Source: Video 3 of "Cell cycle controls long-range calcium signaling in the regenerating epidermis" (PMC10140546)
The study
The authors image the basal stem cell layer of the ear epidermis in living, anaesthetised adult mice by two-photon microscopy. They study calcium signalling between cells and its relation to the cell cycle.

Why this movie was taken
To compare normal skin with skin whose basal cells are made to express the cell cycle inhibitor Cdkn1b (p27), used to stall them in G1 and so deplete G2 cells. Left, 'Control': littermate without the Cdkn1b transgene (K14-rtTA; R26-GCaMP6s). Right, 'Cdkn1b': K14-rtTA; tetO-Cdkn1b; R26-GCaMP6s. Both were filmed 3 days after doxycycline was started. Green is the calcium sensor GCaMP6s, brighter when cytosolic calcium rises; it is expressed constitutively, not only in epidermal cells. There is no nuclear marker. One frame every 2 s for about 30 min, played at 80× real speed. Scale bar 25 µm.

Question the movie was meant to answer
Does calcium activity in the basal layer differ between control and Cdkn1b-expressing skin, and if so, how?

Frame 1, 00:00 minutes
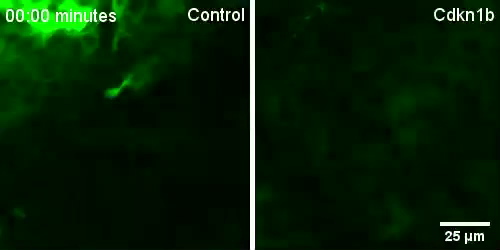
The basal layer of ear epidermis is a sheet of stem cells on the basement membrane, where cells divide, or leave upward to differentiate, while staying coupled to their neighbours. Gap junctions, largely connexin 43 in mouse basal keratinocytes, pass small messengers such as IP3 and calcium, so release from the ER in one cell can spread to others. Cells pass through G1, S and G2 out of step with one another. Cdkn1b inhibits cyclin-CDK complexes and should hold cells in G1, so the comparison asks whether tissue short of G2 cells still signals normally.

At this instant most basal cells on both sides rest at low cytosolic calcium, with GCaMP6s too dim to outline them. In the control, one region at the field edge is intensely bright and fades into surrounding tissue through branching strands, which fits a calcium rise shared by several adjoining cells. A single frame cannot separate that from a constantly bright structure, such as a follicle or a non-epidermal cell. The slender bright profile nearby is probably not a typical basal keratinocyte; it may be a dendritic cell or nerve process, since the sensor is not restricted to epidermis. The Cdkn1b side has only faint patches and a few specks, so no clear transient yet.

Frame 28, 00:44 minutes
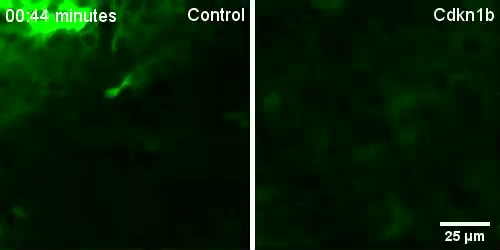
Neither tissue fires a calcium transient that can be told from background over these 44 s, so most of the sheet stays at rest. A few cell-sized patches brighten faintly: in the control one far from the bright region from about 00:28, in Cdkn1b skin one by 12 s that then dims and another that creeps up toward 00:44. Each changes by only about 10 of 255 grey levels, in blocky steps that video compression can produce. Small IP3-driven release kept within one cell is possible, but the signal is too weak to call, and nothing passes to neighbours.

The control's intense region and the slender profile barely change over 44 s. That weakens my earlier reading of a shared transient: sustained calcium remains possible, but a constantly bright structure such as a follicle now seems likelier. Dark-centred rings beside it look like cells with sensor excluded from their nuclei, and one of them dims by about a quarter, so cells at the region's margin may already be changing their calcium.

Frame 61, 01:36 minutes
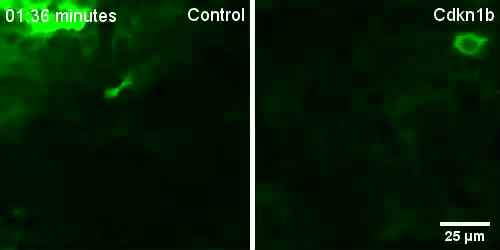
A single cell in Cdkn1b skin fires a strong calcium transient that stays within its borders. At 01:16 it shows only as a faint rim; about 4 s later GCaMP6s shines throughout its cytoplasm, leaving a darker nucleus, and it holds there until about 01:29. By 01:36 roughly half of the rise is gone. So quick a rise followed by a slower decline fits ER release, probably through IP3 receptors, with SERCA and plasma membrane pumps then clearing the calcium. Neighbours do not light up, so too little messenger probably crosses their gap junctions to trigger release there. In mouse ear skin, spikes confined to one basal cell are the commonest pattern and last about 4 s in the median (PMC5919969), so this one is unusually long. The cell is probably a basal keratinocyte, although its pointed corner leaves a dendritic cell possible. If it is a keratinocyte, Cdkn1b skin can still start calcium signals; its cell cycle phase is unknown.

The control shows no comparable transient, and its bright region stays steady.

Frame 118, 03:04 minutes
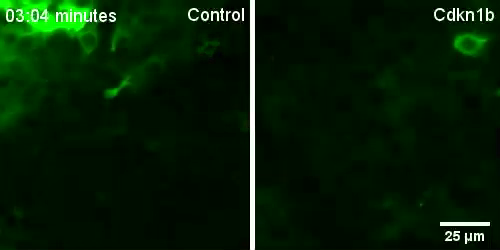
A single control cell now fires its own calcium transient. It is at rest at 01:45, GCaMP6s outlines its angular cytoplasm around a dark nucleus by 01:52, the signal holds until about 02:20, and it is nearly gone by 03:04. The rise takes about 6 s and the fall over 40 s, which fits quick ER release, then perhaps continued IP3 production before pumps restore rest. Its immediate neighbours stay dark, so both tissues can produce signals confined to one cell.

The Cdkn1b cell does not settle back to rest. From a low near 01:45 its calcium steps up to a plateau between about 01:52 and 02:17, dips, climbs again to a sharper peak at 02:30-02:36, drops by 02:52 and partly rebounds by 03:04. Such repeated rises probably reflect IP3 receptors releasing calcium as the ER refills, although a dendritic cell remains possible.

Beside the control's bright region, one ringed cell brightens by about 02:30 and a thin cell edge or process by 02:52. They might be linked, but no front travels between them.

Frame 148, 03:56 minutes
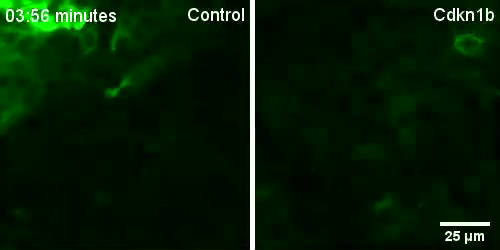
The Cdkn1b cell goes through another calcium cycle, so its activity is now better described as repeated, irregular oscillation than as one transient with a rebound. From its partial recovery at 03:04 it climbs to a broad peak between about 03:24 and 03:36, then falls by 03:47, leaving a faint cytoplasmic rim at 03:56. Counting the plateau that began near 01:52, the rises have started about 30-50 s apart, near 01:17, 01:49, 02:27 and 03:12. This rise is much slower than the first, while the fall is about as quick, perhaps because persistent IP3 and calcium entry build the signal until IP3 receptors inactivate and pumps dominate. The cell keeps its outline and neighbours stay dark, which argues against drift in focus and against spread through gap junctions. Whether it is a keratinocyte remains unsettled.

The control cell that fired earlier reaches rest by 03:14, and no new control transient follows, while parts of the bright region begin to lose signal, so it is not simply a constant structure. In Cdkn1b skin, a separate small patch brightens weakly from about 03:46; it is too faint to call a calcium event yet.

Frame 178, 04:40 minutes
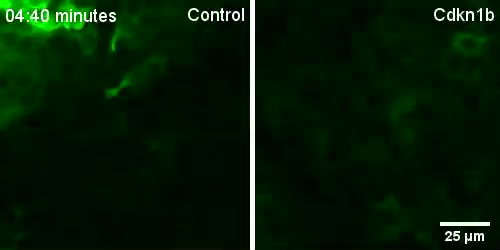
The oscillating Cdkn1b cell goes quiet: after falling to a faint cytoplasmic rim by 04:00 it stays there until 04:40, with no new calcium peak. Its earlier rises came about 30-50 s apart, so another might have been expected by about 04:00. The run may have ended or only paused, probably because IP3 fell below the level needed to reopen its receptors, or because ER stores are still refilling. The rim remains slightly above its surroundings, so calcium may not be fully back to rest. Neighbours never joined in during the run.

The small Cdkn1b patch did not grow into a transient; it dimmed by 04:02 along with faint patches in both tissues, which points to the recording rather than calcium.

In control skin, part of the bright region has lost nearly half of its signal since about 02:30, so some of its brightness probably comes from calcium that can fall. The thin edge or process beside it brightens modestly by 04:28 and stays raised, while the slender profile holds steady. This could be a local calcium rise in a non-keratinocyte process, and it does not spread. Neither tissue shows a multicellular wave so far.

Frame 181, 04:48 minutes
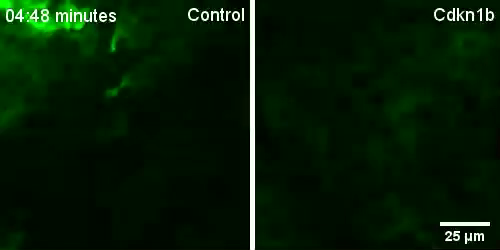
No new calcium signal starts in either tissue over these 8 s, and nothing spreads between cells. The Cdkn1b cell that had been oscillating is now close to rest: its GCaMP6s rim is steady through 04:44 and almost lost in the background at 04:48. Its pumps have probably cleared most of the remaining calcium. The drop cannot be timed as a fast clearance step, though, because faint patches in both tissues fade at the same moment, which points to video compression refreshing the picture. The slightly raised calcium I read from the rim at 04:40 may therefore have been partly a leftover image. More than a minute has passed since the 03:30 peak, so the run has at least paused.

In the control, the thin process beside the bright region loses its faint extension in the same step, but its core stays lit, as does the slender profile. Those signals are real, whether from raised calcium or abundant sensor.

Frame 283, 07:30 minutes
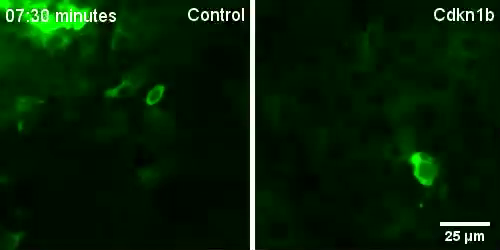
Single cells in both tissues raise calcium again. In Cdkn1b skin, a cell at rest at 07:21 is faintly raised at 07:24 and intensely bright by 07:28, with GCaMP6s filling its cytoplasm around a darker nucleus and strongest at one corner. ER release probably drives this rise of about 6 s, and surrounding cells stay dark. It is not the earlier oscillator restarting: this cell lies about 65 µm from it, and the oscillator remains at rest. The bright corner could belong to a second, overlapping cell.

In the control, a small oval cell lights up between 06:24 and 06:31 and remains raised at 07:30, though dimmer. This plateau of about a minute probably needs continued IP3 production or calcium entry. A small bright profile appears by 05:58 near the field edge, with a fainter patch beside it by 06:31; they may be linked, but no wave is seen.

The bright region, which had dimmed to about 04:50, regains most of its signal by 07:00, while the slender profile changes little. A slow fall and recovery fits calcium in the region's cells better than a structure of constant brightness.

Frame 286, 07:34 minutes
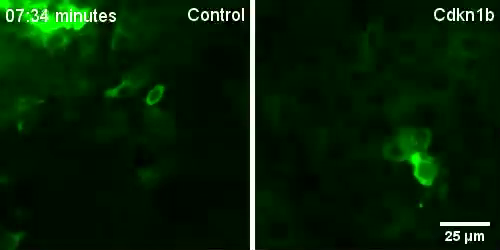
Calcium signalling in Cdkn1b skin now involves a small group of cells, the first clear multicellular event in this movie. Within 4 s, about three cells adjoining the bright corner of the intense cell light up together, their GCaMP6s-filled cytoplasm outlining at least two dark nuclei. Their packed, ringed shapes suggest basal keratinocytes.

The intense cell was raised first and stays bright, so it probably triggered its neighbours. IP3 or calcium crossing gap junctions could set off ER release in each; released ATP acting on purinergic receptors is an alternative. The response reaches roughly 15 µm to one side only, while cells on the opposite side stay dark, perhaps because coupling or readiness to release calcium differs. A faint haze lay there at 07:30, so the neighbours may have begun rising before I called them dark.

G1-stalled tissue can therefore apparently still share a signal locally, though each cell's cycle phase is unknown. Control cells hold steady, including the raised oval cell.

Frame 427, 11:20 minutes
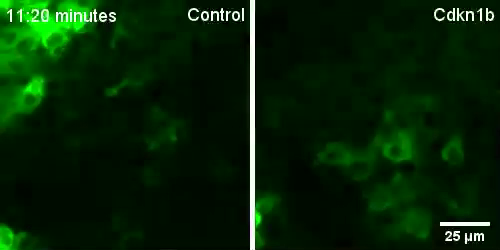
The Cdkn1b basal layer builds a sustained multicellular calcium event from two starting points. While the first few cells brighten, another cell about 25 µm away, on the trigger's other side, fires by 07:40 with resting cells between. Each focus recruits neighbours, the gap fills by about 08:10, and about twenty cells across 75 µm are raised by 08:50.

The farthest cells lie roughly 55 µm from the trigger and join within a minute, about 1 µm/s, close to the 0.95 µm/s of spreading spikes in mouse ear epidermis (PMC5919969). Relay through gap junctions or ATP would give this, each cell releasing its own ER calcium; the second focus needs a signal that skipped cells or an independent start. A few enclosed cells stay dark, perhaps poorly coupled. Calcium peaks near 09:10 and declines slowly from about 09:25, with several cells still raised at 11:20, suggesting prolonged IP3 or calcium entry. A separate rise begins at the field edge by about 09:20.

The control oval cell fires again at 08:00 and is dark by 08:16, as adjoining cells brighten faintly, a plausible handoff. Three elongated cells fire separately between 07:53 and 08:25. Ringed cells beside the bright region brighten, another strongly by 11:20, and the lower corner on the same side rises, abruptly near 11:00.

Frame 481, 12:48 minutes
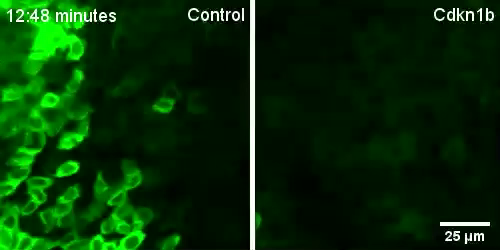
Control skin now produces the largest multicellular calcium event so far, while the Cdkn1b cluster recovers. From about 11:26, keratinocyte-like cells light up outward from the bright region and, separately, inward from the lower corner, which had been raised for some minutes. By 12:48 the two groups nearly meet, with roughly forty cells raised. The cells brighten in place, which argues against tissue drift.

The front covers only about 15–20 µm in some 25 s, or 0.6–0.8 µm/s. That is near the 0.95 µm/s reported for spikes spreading through mouse ear basal layer, which always began around hair follicles (PMC5919969). It probably advances by stepwise relay through gap junctions or ATP, each cell needing to reach its own release threshold. Patchy recruitment ahead of the front, including a cell well beyond it by 11:52, fits unequal coupling or readiness. Most recruited cells stay raised, suggesting prolonged IP3 or calcium entry.

The bright region is therefore not just a constant structure: its margin signals. It could still be a follicle mouth whose cells start the event. The Cdkn1b cluster is near rest by 12:48, more than five minutes after it began.

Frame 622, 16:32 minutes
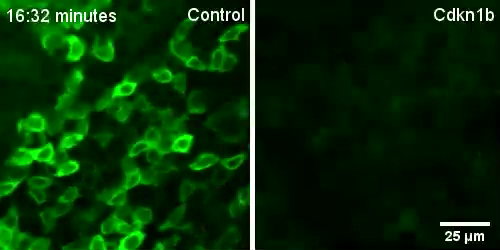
Control skin carries its calcium event across most of the field: about half of the area is bright between 14:00 and 15:10, and about two thirds is recruited in all. The two groups merge by 13:26, a separate focus appears at the far lower corner by about 13:10, and cells up to the opposite edge join by 14:04. The far upper corner follows piecemeal from about 13:40 to 16:32. This minutes-long recruitment supports stepwise relay, although the separate focus could be a wave arriving from outside the field or out of plane.

Behind the front, cells recover unevenly: many dim from about 14:40, some stay raised, and one previously dark cell fires by 15:56. Each cell probably sets its own duration. The bright region loses much of its signal and resolves into a few ringed cells, so part of it was prolonged high calcium. Its edge stays bright, however, so a follicle mouth with signalling cells at its margin remains possible.

In Cdkn1b skin, the edge signal fades by 14:04 and the cell that began the 07:28 cluster rises weakly near 13:40. Another cell fires a clear transient, brightening from 15:18 to a peak at 15:24 and fading by about 15:50, without spread. One field per condition cannot attribute the difference in spread to G2 depletion.

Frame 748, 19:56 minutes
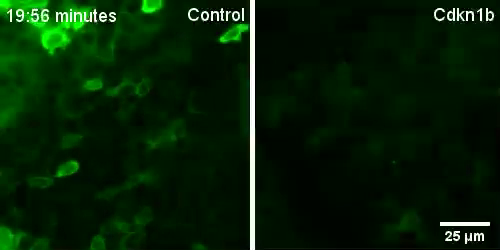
The control sheet now clears most of its field-wide calcium event, roughly eight minutes after the spread began. Recovery is patchy rather than a returning front: many cells still raised at 17:06 have dimmed by 17:42, including late-recruited cells of the far upper corner, and most others follow by 19:20. Being recruited last therefore does not mean staying active longest. Each cell's own balance of IP3 production, calcium entry and pumping probably sets its duration.

Some control cells fire as others recover. An oval cell rises by 17:42 and is still faintly raised at 19:56; a ringed cell peaks near 18:46 and fades; a corner cell near rest by 19:20 is bright again at 19:56. Surrounding cells do not follow, perhaps because their stores or IP3 receptors have not recovered. Near the upper edge, one cell with short projections becomes intense by 18:46, so activity persists there; its identity is uncertain.

Cdkn1b skin shows no clear transient, so the layer stays quiet for now.

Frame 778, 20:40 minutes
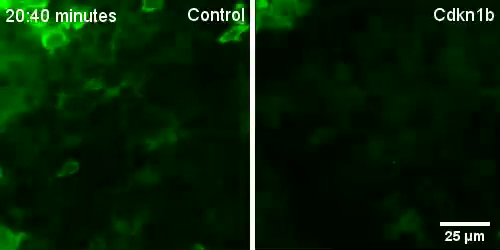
The Cdkn1b layer leaves its quiet period with another multicellular calcium event. Nothing is raised at the field corner at 20:25. A small patch is lit at 20:28, and by 20:32 a group of probably several adjoining cells spans about 25 µm along the edge, still raised at 20:40. Roughly 20 µm is added within about 4 s, several times faster than the control front measured earlier. Near-simultaneous release, or the edge of a wave arriving from outside the field, would both look like this, so its origin and true speed are unknown. G1-stalled skin can therefore share signals repeatedly, probably by gap-junction or ATP relay.

Control skin continues to recover, with local firing. One small cell peaks around 20:08–20:18 and is nearly at rest by 20:40; a cell about 15 µm away lights up by 20:02 and fades, and another brightens modestly from 20:28. No front links them, so independent firing is as likely as relay. The intense cell with projections stays raised. Several faint outlines vanish together by 20:02, too abruptly to read as clearance because compression may contribute.

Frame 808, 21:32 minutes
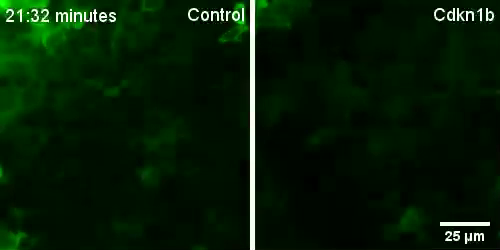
The Cdkn1b group at the field corner lets its calcium fall without passing the signal into the rest of the sheet. These cells stay well raised through about 21:06, then dim, and at 21:32 about half of the peak rise is left, strongest at the corner and along a thin edge. The signal has lasted a minute and is still clearing, against several minutes for the first cluster, and its border barely moves after 20:40. Perhaps too little IP3 or ATP reached the cells beyond to trigger release, or those cells were not ready to respond. If the wave came from outside the field, only its margin is visible.

Control skin keeps recovering. The ringed cell beside the bright region holds until about 21:12 and has dimmed clearly by 21:32, so prolonged calcium there also ends. The small oval cell fades by 21:12, although its first drop coincides with a compression refresh. A cell-sized patch in mid-field brightens modestly around 21:12–21:22, then weakens; nearby cells do not follow, so it probably fired alone.

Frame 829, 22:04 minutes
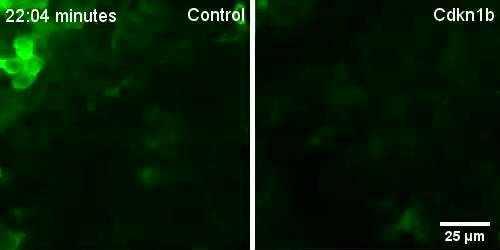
Control skin fires a new multicellular calcium event next to the initial bright region. Only diffuse glow is visible there at 21:58. At 22:00 two adjoining cells at the field edge are lit, and by 22:04 the cells above and below them have joined, making about four bright cells spanning roughly 25 µm, with GCaMP6s filling their cytoplasm around darker nuclei. Their packed, ringed shapes suggest keratinocytes. The order, a pair first and its neighbours within about 4 s, fits ER release relayed by IP3 or calcium through gap junctions or by ATP, although a shared trigger or a wave entering from beyond the edge is possible.

The group has a sharp border, and the cells beyond it have not followed. This tissue took part in the earlier field-wide event, so at least some of its cells seem to have refilled their stores and become excitable again.

In Cdkn1b skin, the corner group keeps clearing: a faint haze is left at 21:36, and it is close to rest by 22:04. A patch near the lower edge brightens at 21:36 and dims soon after; it is too faint and brief to call a transient, and the change coincides with a compression refresh.

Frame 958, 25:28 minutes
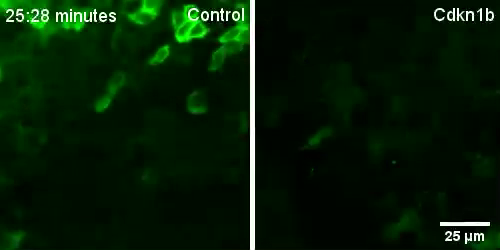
Control skin ends one local calcium event and begins a scattered one at the opposite upper corner. The group beside the initial bright region gains perhaps one or two cells by 22:40, stops at about 25–30 µm, dims unevenly from 23:14 and is near rest by 24:56. Earlier these cells may have helped seed a field-wide event; now the signal dies out locally, perhaps because surrounding cells are still refractory or too little IP3 or ATP reaches them.

At the far corner, one profile is raised by 23:14, two ringed elongated cells by 24:22, and roughly eight to ten cells by 25:28, with dark cells between. Several of them adjoin, which fits patchy relay, but separate firing is possible. In mid-field, an elongated cell slowly brightens and dims, then an end-to-end neighbour rises by 25:28, a plausible cell-to-cell handoff.

In Cdkn1b skin, one tapered cell brightens at one end by 24:09, fills by 24:16 and falls by 24:56 without spread; its shape leaves a dendritic cell possible. A patch at the far lower edge lights up at about 25:20 and stays raised, probably a cell or group cut off by the field border.

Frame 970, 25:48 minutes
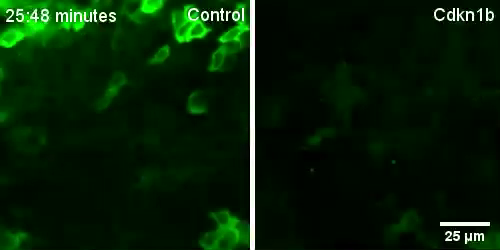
Control skin starts another multicellular calcium event, at the lower corner away from the active upper edge. These cells are at rest at 25:44, but by 25:48 roughly five adjoining cells spanning about 25 µm are raised, with GCaMP6s outlining darker nuclei. ER release relayed through gap junctions or by ATP probably recruits them. No raised cells bridge them to the upper group, so this is a separate local trigger or the edge of a wave from outside the field.

Beside the initial bright region, a ringed cell fires by 25:36, loses over half of its rise by 25:44 and is intense again at 25:48, perhaps a rapid oscillation, though two peaks about 12 s apart are too few to be sure. The upper-corner cells stay raised and one elongated cell there strengthens, without a clear advance. In the mid-field pair, the first cell dims by 25:36 while its neighbour stays raised, consistent with a handoff.

Cdkn1b skin starts no new transient, but the patch that rose at its lower edge near 25:20 stays raised, without reaching cells farther inside the field.

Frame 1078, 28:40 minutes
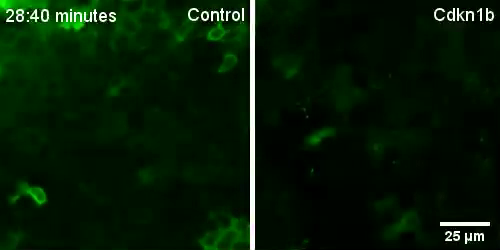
Control skin lets its local calcium events die down without joining them into another field-wide event. The lower-corner group gains ringed cells and is strongest near 26:20, dims by 27:24, rebounds by 27:31 and is well down at 28:40, staying about 25 µm across. Such a rebound suggests release resuming as stores refill. Cells beside the initial bright region peak around 26:20, with one or two neighbours, and have mostly recovered by 28:16. The upper-corner cells fade more gradually from 27:18. Perhaps too few surrounding cells are ready to release calcium. A separate cell near the opposite lower corner fires by 28:16, and a neighbouring profile is lit by 28:40, so relay may be starting there.

Cdkn1b skin is active too. The upper-corner group that fired at 20:32 does so again: briefly at 26:40, fading by 26:50, then more broadly from 27:05 over about 25 µm, clearing by about 28:40. A cell about 20 µm from the corner brightens between the two rises, by 26:56, and stays faintly raised; it may have been recruited or fired alone. The lower-edge patch fades by 27:12, and the tapered cell that fired near 24:16 brightens again from about 28:10. Signals therefore still repeat in G1-stalled tissue, but stay local.

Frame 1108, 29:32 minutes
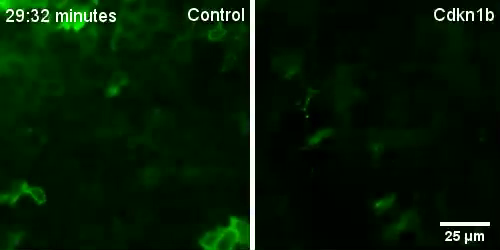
Control skin fires the lower-corner group again, its third rise after 25:48 and the rebound of 27:31. These cells dim to a faint glow by 28:50–29:00, begin to rise at 29:06, and are bright around dark nuclei by 29:10, staying so at 29:32. About a minute and a half after the previous rise, their ER stores and IP3 receptors have evidently recovered enough for release. The ringed cells at the group's inner border, which joined by 26:20, stay dark now, so recovery alone does not make the signal spread; cells beyond probably receive too little IP3 or ATP, or have higher thresholds.

Near the opposite lower corner, the first cell fades from about 29:12 while the profile beside it extends its signal to the field edge, which supports a handoff. The two upper-corner cells near the field edge keep recovering, and a small mid-field cell brightens modestly.

In Cdkn1b skin, the upper-corner group is at rest from about 28:48. One small profile brightens by 29:00 and persists while the tapered one dims slightly. These opposite changes make a uniform focal shift less likely. A beaded thread, possibly a nerve process or autofluorescent debris, also brightens, but no signal spreads between cells.

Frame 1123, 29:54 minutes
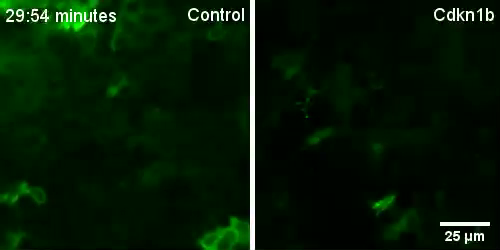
A single small cell in Cdkn1b skin raises calcium further. It is the profile that brightened around 29:00. Its GCaMP6s signal dips slightly by 29:42, climbs from 29:44 and is clearly stronger by 29:52-29:54, while nearby profiles hold steady, which argues against a focal shift. IP3-driven ER release is likely, and the rise within about 10 s stays inside its borders. The cell is only about 10 µm long, shows no clear dark nucleus and seems to carry short projections, so it may be a dendritic cell rather than a keratinocyte.

In control skin, the lower-corner group stays raised for over 40 s without recruiting neighbours, again suggesting sustained IP3 or calcium entry. The handoff pair also holds, while the ringed upper-corner cell keeps clearing calcium.

Over the whole recording, both tissues signal between cells and both have groups that fire more than once, but only control produced an event across most of the field, and it had more and brighter local groups. The control field also holds a bright region that may be a follicle mouth, so one field each cannot tie the difference to G2 loss.

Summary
Basal keratinocytes can share calcium signals through gap junctions or released ATP, each recruited cell probably releasing calcium from its ER. GCaMP6s rises here ranged from single cells to most of the control field.

In Cdkn1b skin, one cell rose four times between 01:17 and 03:36 without recruiting neighbours. A cluster began at 07:28 from two foci, reached about twenty cells by 08:50 and was near rest by 12:48. A left-edge signal (09:20-14:00) and single cells (15:24, 24:16, 29:52) were separate. A corner group fired at 20:32 and again at 26:40 and 27:05, and a patch at the lower edge was raised from 25:20 to 27:10.

In the control, a region at the upper edge was bright from the start. It dimmed, recovered and later resolved partly into ringed cells, so some of it was prolonged calcium elevation; it may still be a follicle mouth. From about 11:26, cells near it and at a second focus lit up. About forty were raised by 12:48, and most of the field by 14:04-16:32. Recovery was uneven and mostly complete by 19:20. Later groups (from 22:00, 23:14-25:28, 25:48 with further rises at 27:31 and 29:07) stayed local. The last was still raised at 29:54.

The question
In this pair, yes: control signalling spread farther and was more frequent. At its peak about half of the control field was bright (14:00-15:10), against about a quarter of the Cdkn1b field (09:10). Cdkn1b skin kept single-cell transients (01:20, 15:24), intercellular spread (07:34-08:50) and a group that fired repeatedly (20:32, 26:40, 27:05), so signalling was reduced rather than abolished.

The movie answers the question only partly. It fits the idea that G2 cells support long-range spread, but it shows one field per condition, rare events and no cell cycle or Cdkn1b marker. In the control field of the study's connexin 43 movie, only about 15% was bright at the peak, less than in this Cdkn1b field, so single fields vary widely. Spreading spikes in ear skin have been reported to start around hair follicles (PMC5919969), and only the control field shows a follicle-like region. The Cdkn1b background also halves during the recording, perhaps through a change of depth or bleaching, which could hide weak late activity. It cannot show that G2 loss is the cause.

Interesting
1. The control event advanced about 15-20 µm in 25 s, near the published ear-skin speed of 0.95 µm/s (PMC5919969), and left dark cells between recruited ones (12:48). The Cdkn1b cluster spread at a similar speed, roughly 1 µm/s, but stopped sooner. G1-stalled cells may relay normally yet over a shorter range. The speeds are measured, the cause is a guess. Combining GCaMP with a cell cycle reporter, and deleting connexin 43 or blocking purinergic receptors, would test this.

2. The control lower-corner group rose three times (25:48, 27:31, 29:07) and stayed about 25 µm across; the Cdkn1b corner group also repeated without spreading. Such groups may be well-coupled or easily triggered patches. Confidence is moderate, because the field edge hides part of each. Longer recording in a wider field, with local IP3 uncaging inside and outside the patch, would test it.

3. One Cdkn1b cell oscillated, its rises starting about 30-50 s apart, while its neighbours stayed dark. It could be a poorly coupled keratinocyte or a dendritic cell. The repeated peaks are clear; its identity is not. A keratinocyte-restricted sensor plus a Langerhans cell marker would identify it, and dye transfer would test its coupling.

